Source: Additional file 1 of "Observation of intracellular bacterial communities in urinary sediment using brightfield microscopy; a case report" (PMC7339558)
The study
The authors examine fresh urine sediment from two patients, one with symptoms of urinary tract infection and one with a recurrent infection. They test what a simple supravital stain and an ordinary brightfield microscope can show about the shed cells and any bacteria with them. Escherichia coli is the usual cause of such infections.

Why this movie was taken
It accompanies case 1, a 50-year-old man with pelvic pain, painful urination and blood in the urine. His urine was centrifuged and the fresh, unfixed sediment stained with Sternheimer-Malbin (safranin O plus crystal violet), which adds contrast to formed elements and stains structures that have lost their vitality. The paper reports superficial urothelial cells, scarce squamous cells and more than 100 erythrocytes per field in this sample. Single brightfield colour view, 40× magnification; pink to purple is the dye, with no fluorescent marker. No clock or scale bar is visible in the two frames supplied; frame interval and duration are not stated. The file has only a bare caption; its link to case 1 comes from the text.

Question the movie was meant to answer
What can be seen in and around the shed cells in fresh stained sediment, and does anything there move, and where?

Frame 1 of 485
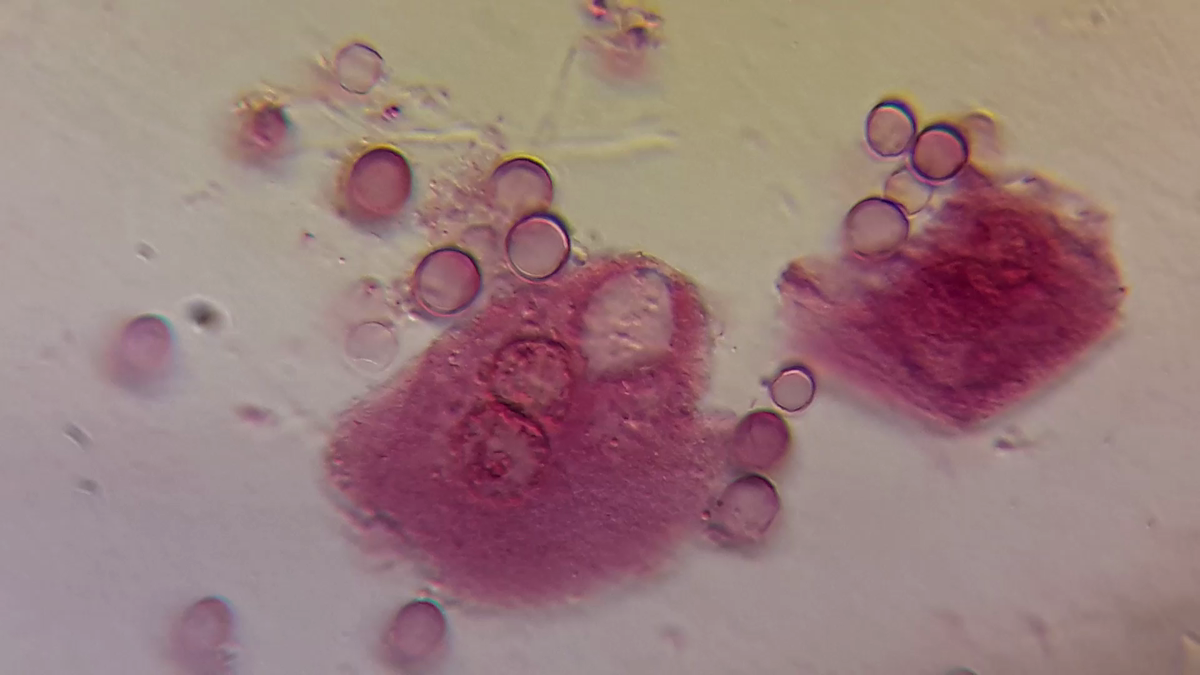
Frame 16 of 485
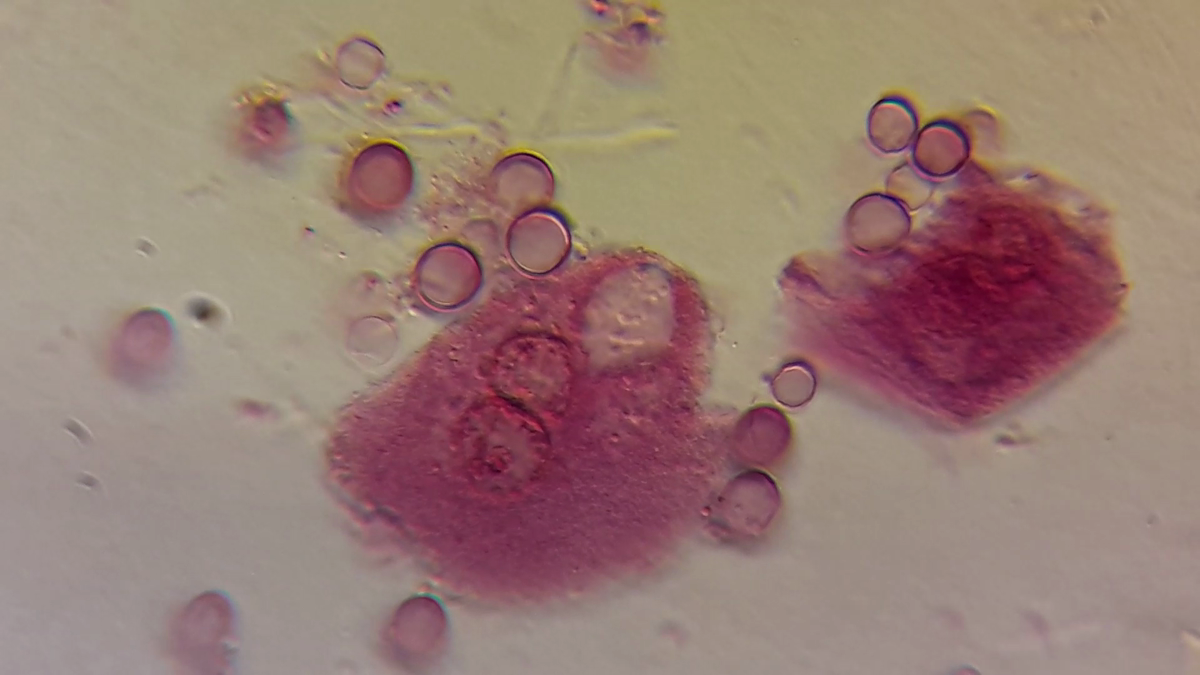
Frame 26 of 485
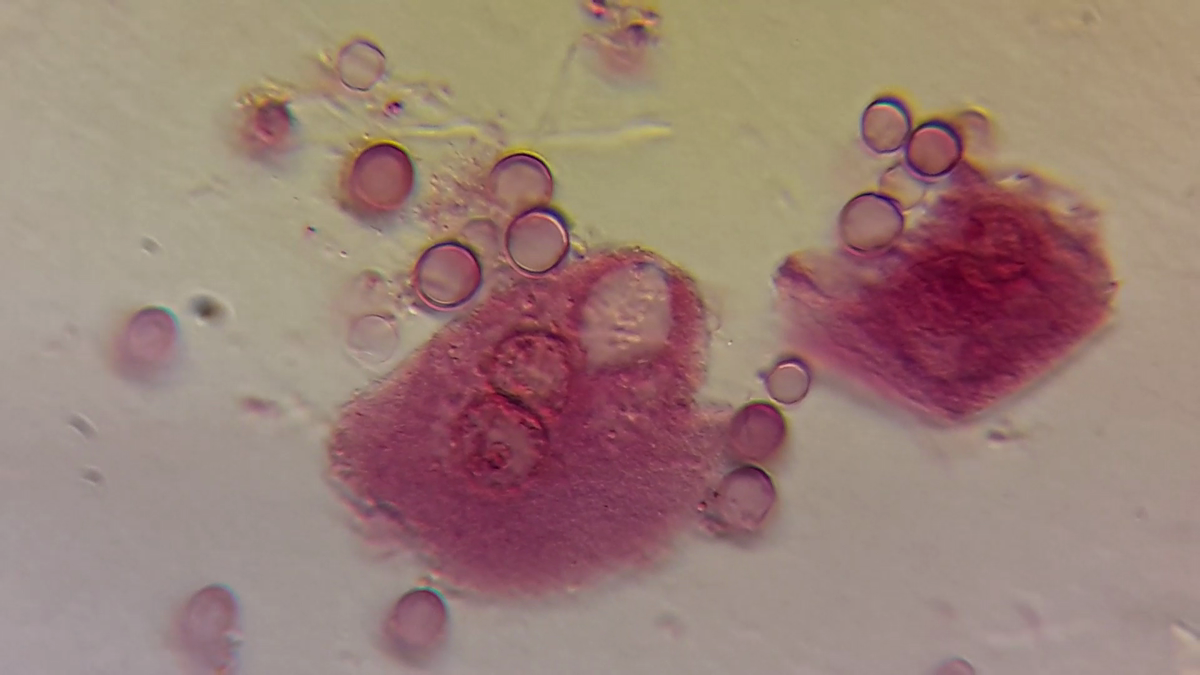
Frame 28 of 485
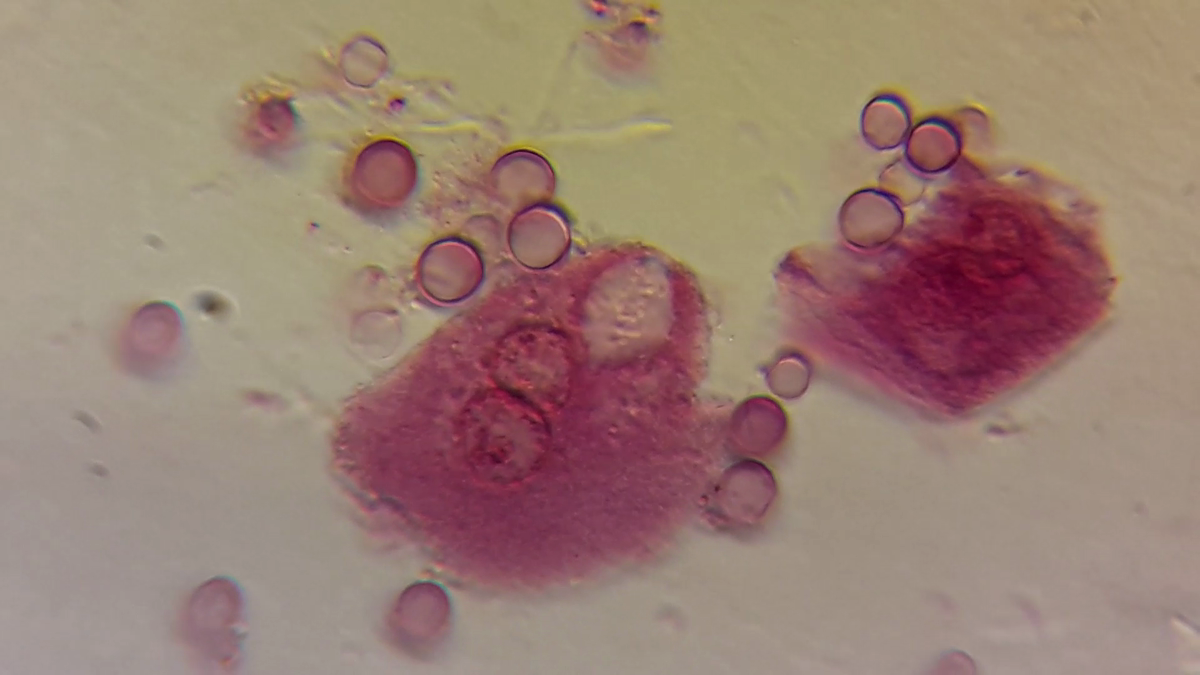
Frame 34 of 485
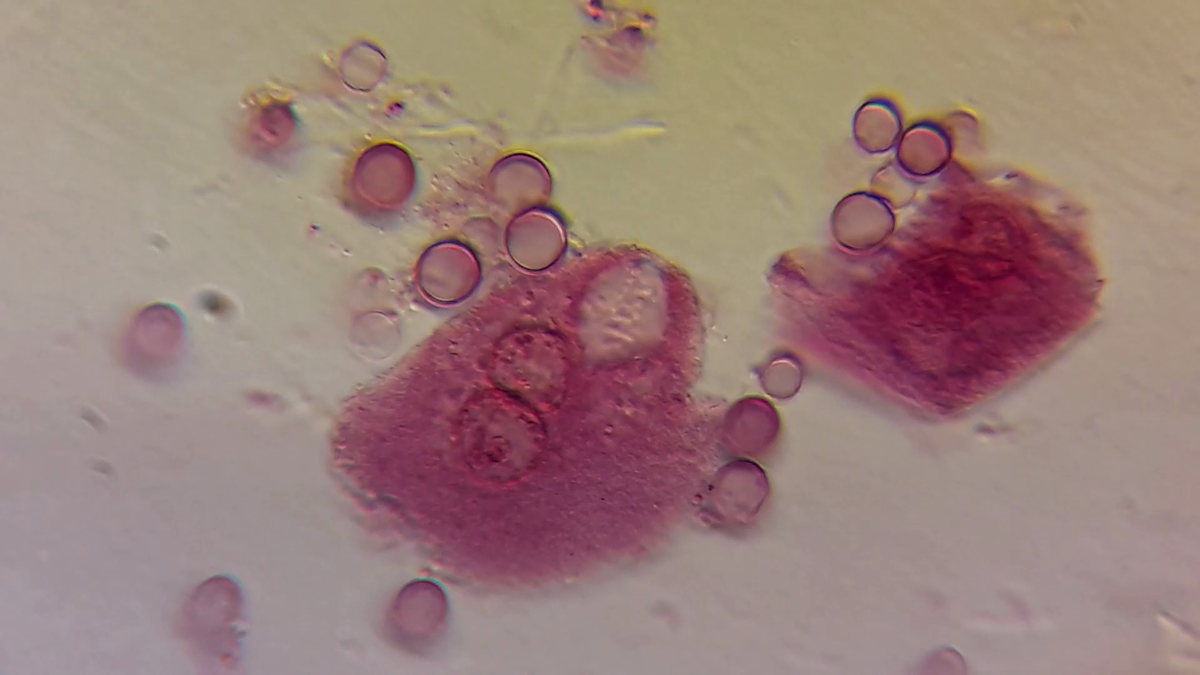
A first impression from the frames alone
Rod-like and rounded grains move only inside a pale compartment of a shed, dye-filled umbrella cell. Seen: grains in the middle and inner end keep rearranging from early to almost the last frame, while the rim, both nuclei, the erythrocytes and the small outside specks keep their pattern, so focus and whole-view drift do not explain it. Known: in experimental infections E. coli can live inside umbrella cells, which are then shed. Inference: this may be a living bacterial population in a large vacuole of a human cell that has probably died, visible with a simple stain. Degenerative granules in Brownian motion remain a full alternative.

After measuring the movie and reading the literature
Bacteria-like rods jiggle inside a shed bladder cell
In the one fresh, stained bladder cell filmed, rod-like grains really do jiggle inside a clear pocket, but the paper already reports this as moving bacteria inside the cell, and the jiggling measures like random, hindered movement rather than sustained swimming.

Stated first: this is one compartment in one cell in one movie, with no label, fixation control, viability test or depth series. Bacterial identity, enclosure and life are therefore untested here.

The cell is a shed, dye-filled binucleate bladder surface cell from a man with an E. coli urinary infection. Beside its nuclei lies a pale, sharply edged compartment holding grains.

The movement is real. Aligned to the nuclei, the inner and middle compartment falls to a correlation of about 0.6 with itself over 100-300 frames, while nuclei, rim, cytoplasm and an erythrocyte stay at 0.94-0.99. The second cell stays at 0.93-0.97 when each region is allowed its own shift. All three colour channels agree and nuclear sharpness is steady. Movement is already present in frames 1-16, although longer early comparisons are unusable because the controls also change.

Two parts of the description failed. Movement is not found only inside: two free filaments outside shift or slide. And the outer part of the compartment is nearly fixed. Counting mobile grains is not reliable: 38 of 54 compartment tracks pass the threshold, but so do 18 of 76 tracks on static nuclear texture.

The grains look like rods. One longer form, nearly an erythrocyte diameter by eye, swings into view around frames 253-280 and may be two cells. The motion is slightly subdiffusive, exponent 0.82-0.88 across three linking distances, with no positive persistence after noise correction. In the same tracker a simulated random walker gave 0.90 and a simulated persistent mover 1.77. Sustained travel at that simulated speed is therefore not seen; fast, brief or non-travelling flagellar motion is untested. Hindered Brownian wobble is the simplest reading, and it would look the same in dead rods or inert granules.

The best explanation is E. coli in a fluid-filled vacuole (about 80% for bacteria, 70% for enclosure). It rests on rod shape and on nitrites, free rods and filaments and positive culture in this patient, not on the motion. Degenerative granules and a pit open to urine remain possible.

The source paper already reports 'moving short rod bacteria' in an endosome of a superficial urothelial cell, cites this movie, and arrows this compartment in Fig. 1; Fig. 2 was also opened. Related intracellular bacteria in human urine cells, including with this stain, are in print, as is Brownian motion of free bacteria in stained sediment. What is left as new is a small measurement: the motion is local, partial and non-persistent. It scores low.

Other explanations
1. Degenerative granules or debris in Brownian motion in a hydropic vacuole (about 15-20%): fits the undirected motion and dye-filled cell; fits less well with rod shapes and heavy E. coli infection. Not excluded. 2. Bacteria in a pit or fold open to urine, or above or below the cell (about 25-30%, overlaps with the bacterial reading): one focal plane cannot exclude it; sharp rim and confinement argue mildly against. 3. Flagellar movement under crowding (about 20-25%): no positive step correlation and exponent below 1 at all three linking gates, but fast, brief or non-translating flagellar motion is not tested. 4. Focus, drift, compression or lighting artefact (<2%): controls stay fixed, all three channels agree, own-shift matching gives the same result. 5. Bulk flow: free filaments outside drift, but flow does not explain non-persistent wobble in the compartment.

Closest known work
Nearest: PMC7339558 (opened), the source paper: same cell, same movement, same interpretation. Left as new: only the measurement that the movement is local, partial and non-persistent.
PMC11960099 (passages read): Sternheimer-Malbin brightfield at 40x of human urine sediment with adherent, intracellular and filamentous E. coli; no motion in the passages read.
PMC4022969 (passages read): intracellular bacteria in shed urothelial cells of 44% of renal transplant recipients; no motion in the passages read.
PMC9132813 (passages read): free bacteria in stained urine sediment with Brownian motion; not inside cells.
PMC8354636 (passages read): time-lapse of intracellular communities with bacterial shedding, host-cell exfoliation and filamentous growth on a bladder chip; not patient sediment.
PMC12407437 (word search only): coccoid E. coli inside host cells; no passage on motility or vacuoles was returned from the article body.
PMC11181538 (abstract opening only): intracellular bacteria in human urothelial cells by confocal microscopy.
PMC7332727 (abstract opening only): E. coli toxin that makes vacuoles in bladder cells; a lead only.
Rosen 2007 and Robino 2014: known here only through the source paper's citations.

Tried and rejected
Whole-view drift (about 19 px range from frame 47 on) removed by registration and cross-checked with own-shift matching. Focus change rejected by steady nuclear contrast. 13 near-duplicate frames, no influence. Debris by the lower erythrocyte, flagged in the SD map, looks nearly fixed by eye, with correlation 0.87 at 300 frames; not developed. Otsu vacuole area merged with background and was discarded. Longest-ridge lengths merge neighbouring rods and were not used. The raw step autocorrelation of -0.21 is partly localisation noise; corrected values are used. A count of mobile grains was rejected because 18 of 76 static nuclear tracks also pass the threshold. MSD amplitude depends on the linking gate (4.4 to 8.3 px2 at lag 20), so only the exponent and sign of step correlation are used. Long early lags were dropped because control regions also decorrelate.

